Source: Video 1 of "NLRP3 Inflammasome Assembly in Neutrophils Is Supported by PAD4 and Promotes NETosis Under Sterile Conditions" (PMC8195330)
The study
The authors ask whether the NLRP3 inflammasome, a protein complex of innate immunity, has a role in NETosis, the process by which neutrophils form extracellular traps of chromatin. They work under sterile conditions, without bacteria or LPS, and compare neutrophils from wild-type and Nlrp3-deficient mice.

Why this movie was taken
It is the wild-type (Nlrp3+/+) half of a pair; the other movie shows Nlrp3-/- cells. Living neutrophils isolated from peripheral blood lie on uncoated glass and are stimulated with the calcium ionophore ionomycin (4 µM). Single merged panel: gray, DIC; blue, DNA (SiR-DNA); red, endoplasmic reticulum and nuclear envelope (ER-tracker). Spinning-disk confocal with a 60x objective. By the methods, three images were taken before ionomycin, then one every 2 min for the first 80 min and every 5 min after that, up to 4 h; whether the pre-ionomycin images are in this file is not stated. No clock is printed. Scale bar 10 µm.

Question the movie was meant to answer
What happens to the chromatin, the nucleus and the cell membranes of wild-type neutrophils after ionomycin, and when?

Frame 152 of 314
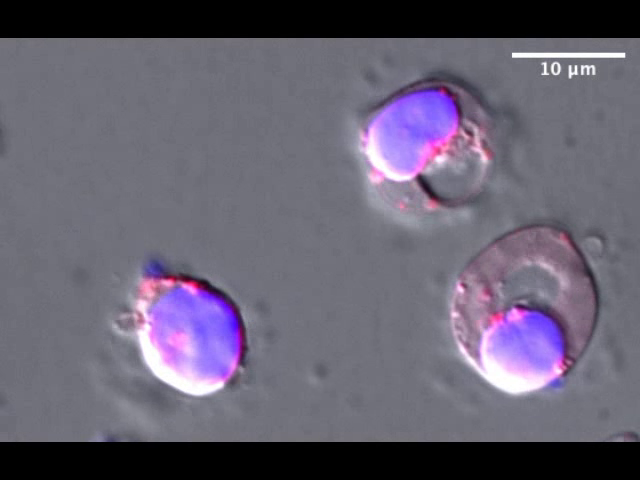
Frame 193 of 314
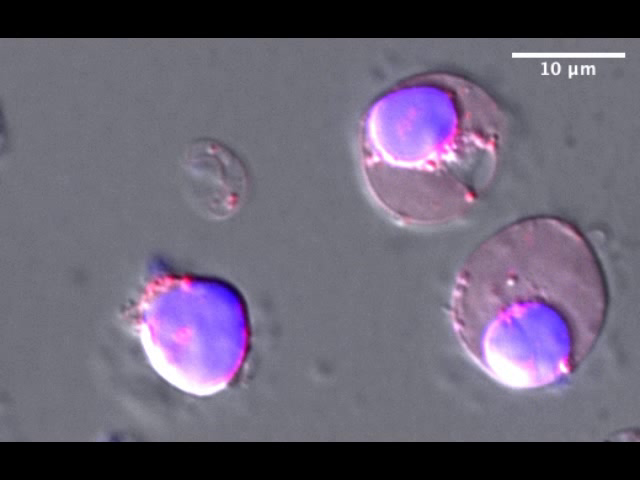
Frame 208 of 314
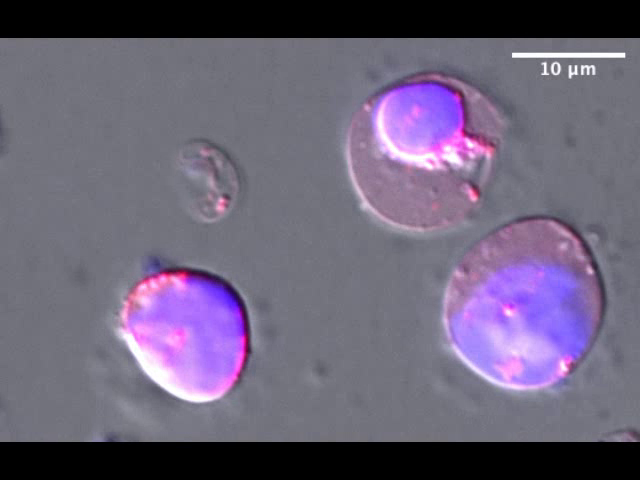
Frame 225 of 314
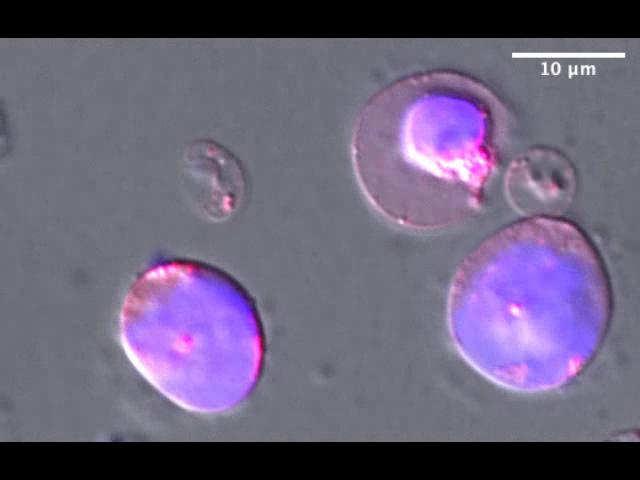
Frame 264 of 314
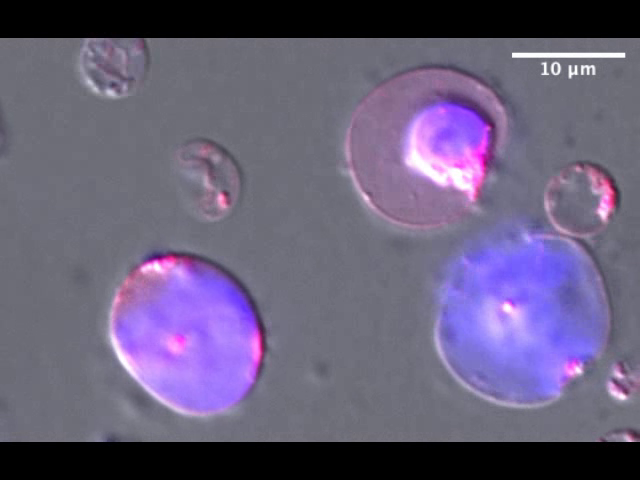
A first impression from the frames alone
Cytoplasmic ballooning and chromatin expansion separate in both directions. The notes stress that swelling does not suffice, as in the upper cell. The converse is also visible: the left cell expands its DNA first (116 to 125) with no ballooned outer membrane, no wide haze-filled cytoplasm and no large vacuole. Its whole-cell swelling comes clearly later (about 206-225). The upper cell reaches about 14 µm and keeps a compact nucleus to the end. The cytoplasmic and nuclear programmes therefore look like parallel branches that may run in either order. That calcium triggers both and that NLRP3 acts on only one branch is inference.

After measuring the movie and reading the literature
Nucleus and cell can swell in either order
Among three ionomycin-treated wild-type mouse neutrophils seen in one optical plane, one expanded its DNA about an hour before the cell enlarged, one swelled before its DNA expanded, and one swelled without its DNA expanding; the first cell's later growth was largely its own DNA, so it is not a mirror image of the other two.

A neutrophil making a NET opens its nucleus and later its outer membrane. The first reader proposed that swelling of the cell and expansion of the DNA are separate and may run in either order. Height, permeability and inhibitors are absent from these movies, so only the order seen in one plane can be judged.

That order is real, one cell each way. In the left cell the outline stayed near 99-106 µm²; between two consecutive images (frames 118-122) its DNA grew from 42 to 58 µm² with the cell at 106 to 107, at all thresholds tried. The other nuclei changed by under 2%. The cell enlarged only from frame 203, about 55-60 minutes later on an inferred clock. The right cell did the reverse: 111 to 178 µm² first, then DNA from 54 to 92 in one image. The upper cell grew from 115 to 163 with constant DNA, up to the end of usable outlines. So: DNA first 1 of 3, swelling first 1 of 3, swelling only 1 of 3.

The claim of a mirror image needs narrowing. Of 53 µm² that the left cell gained late, 38-44 is chromatin. Under a sphere model the space outside DNA does regrow, 300 to 501 µm³, but only to about its value before the DNA step (541). Chromatin pressing a softened membrane outward, with some fluid entry, fits; the neighbours' cytoplasmic balloon is not reproduced. Neubert and colleagues described the left cell's sequence, including with calcium ionophore, so this cell is the ordinary one.

In the Nlrp3-/- movie all three cells balloon by eye. One steps up its DNA in one image before its late growth, but it already held large vacuoles and its outline is measured poorly; another drifts up in DNA area without a step. Swelling without NLRP3 is therefore seen; NLRP3 acting on one branch only is untested and not favoured.

The paper prints both extremes in Figure 4D, a DNA-filled unballooned wild-type cell and a ballooned Nlrp3-/- cell with compact nucleus at 16 min, but scores only nuclear rounding, nuclear burst and membrane rupture, never swelling. A published reply by Thiam and colleagues holds that events follow a specific order; their main study could not be opened. An undetected rise in height of the left cell before its DNA step remains the main open rival. Volume imaging with a permeability dye in many cells would decide it. I rate this a small new case of a known separation.

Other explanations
1. The left cell gained height before its DNA step and the single plane missed it (about 15-20%). For: cell height rises after ionomycin in human neutrophils. Against: outline flat within about 7% from f45 to f118 and then 117 only at f203, while the right cell's swelling showed in the same plane. DIC contrast does not measure height. Not excluded.

2. One fixed sequence (permeabilisation, then enlargement) with nuclear burst variably timed within it (about 15%). For: late smooth outlines and lower DIC contrast. Against: nothing here reports permeability, so it is untested.

3. Threshold, focus or compression artefact (under 5%). Against: the left DNA step holds at three thresholds, in one cell, outside the focus and brightness changes of frames 1-36.

4. Parallel branches with NLRP3 on only one (about 5-10% as stated). For: 3 of 3 Nlrp3-/- cells balloon (by eye). Against: 1 of 3 of them also steps up its DNA, and another (A) drifts up from 21 to 30 µm² without a step.

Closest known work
Nearest opened: PMC6138659 (Neubert 2018, passages). Same: chromatin expands in minutes to the cell membrane, then the cell rounds and ruptures, also with calcium ionophore; this covers the left cell. Differs: no swelling-first or swelling-only cells in the passages read. Left as new: only the within-field contrast of orders, on three cells.

PMC10418979 (passages): A23187, chromatin and cell volumes at fixed times; at 60 min chromatin about 2-fold, cell 1.3-fold. Differs: no order within a cell.

PMC7502743 (whole): states a specific order of events and a rise in height with ionomycin; speaks against free order. Its parent study PMC7132277 and the review PMC8499668 could not be read.

PMC11984736 (passages): chromatin decondensation with incomplete extrusion and glycine-sensitive membrane rupture as distinct outcomes; infection, not ionophore.

PMC6817590 (passages): PAD4 and calpain in calcium-driven decondensation; no swelling order.

PMC7200749: search abstract only, not opened.

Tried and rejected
DNA intensity or dilution: rejected, blue clipped. Red haze as a permeability proxy in the left cell: rejected, mask too small and values jump. Two automatic scale readings: wrong, replaced. Knockout cell areas: threshold outline of cell A fails after about f200; ellipse fits have only 50-65% inliers for cell C and cut its outline, so knockout ballooning is by eye for A and C. A check does give C 97 to about 154 µm² but the cell touches debris and the frame edge. Rate changes after f178 are partly the switch to 5-min intervals; the f118-122 step lies before it.

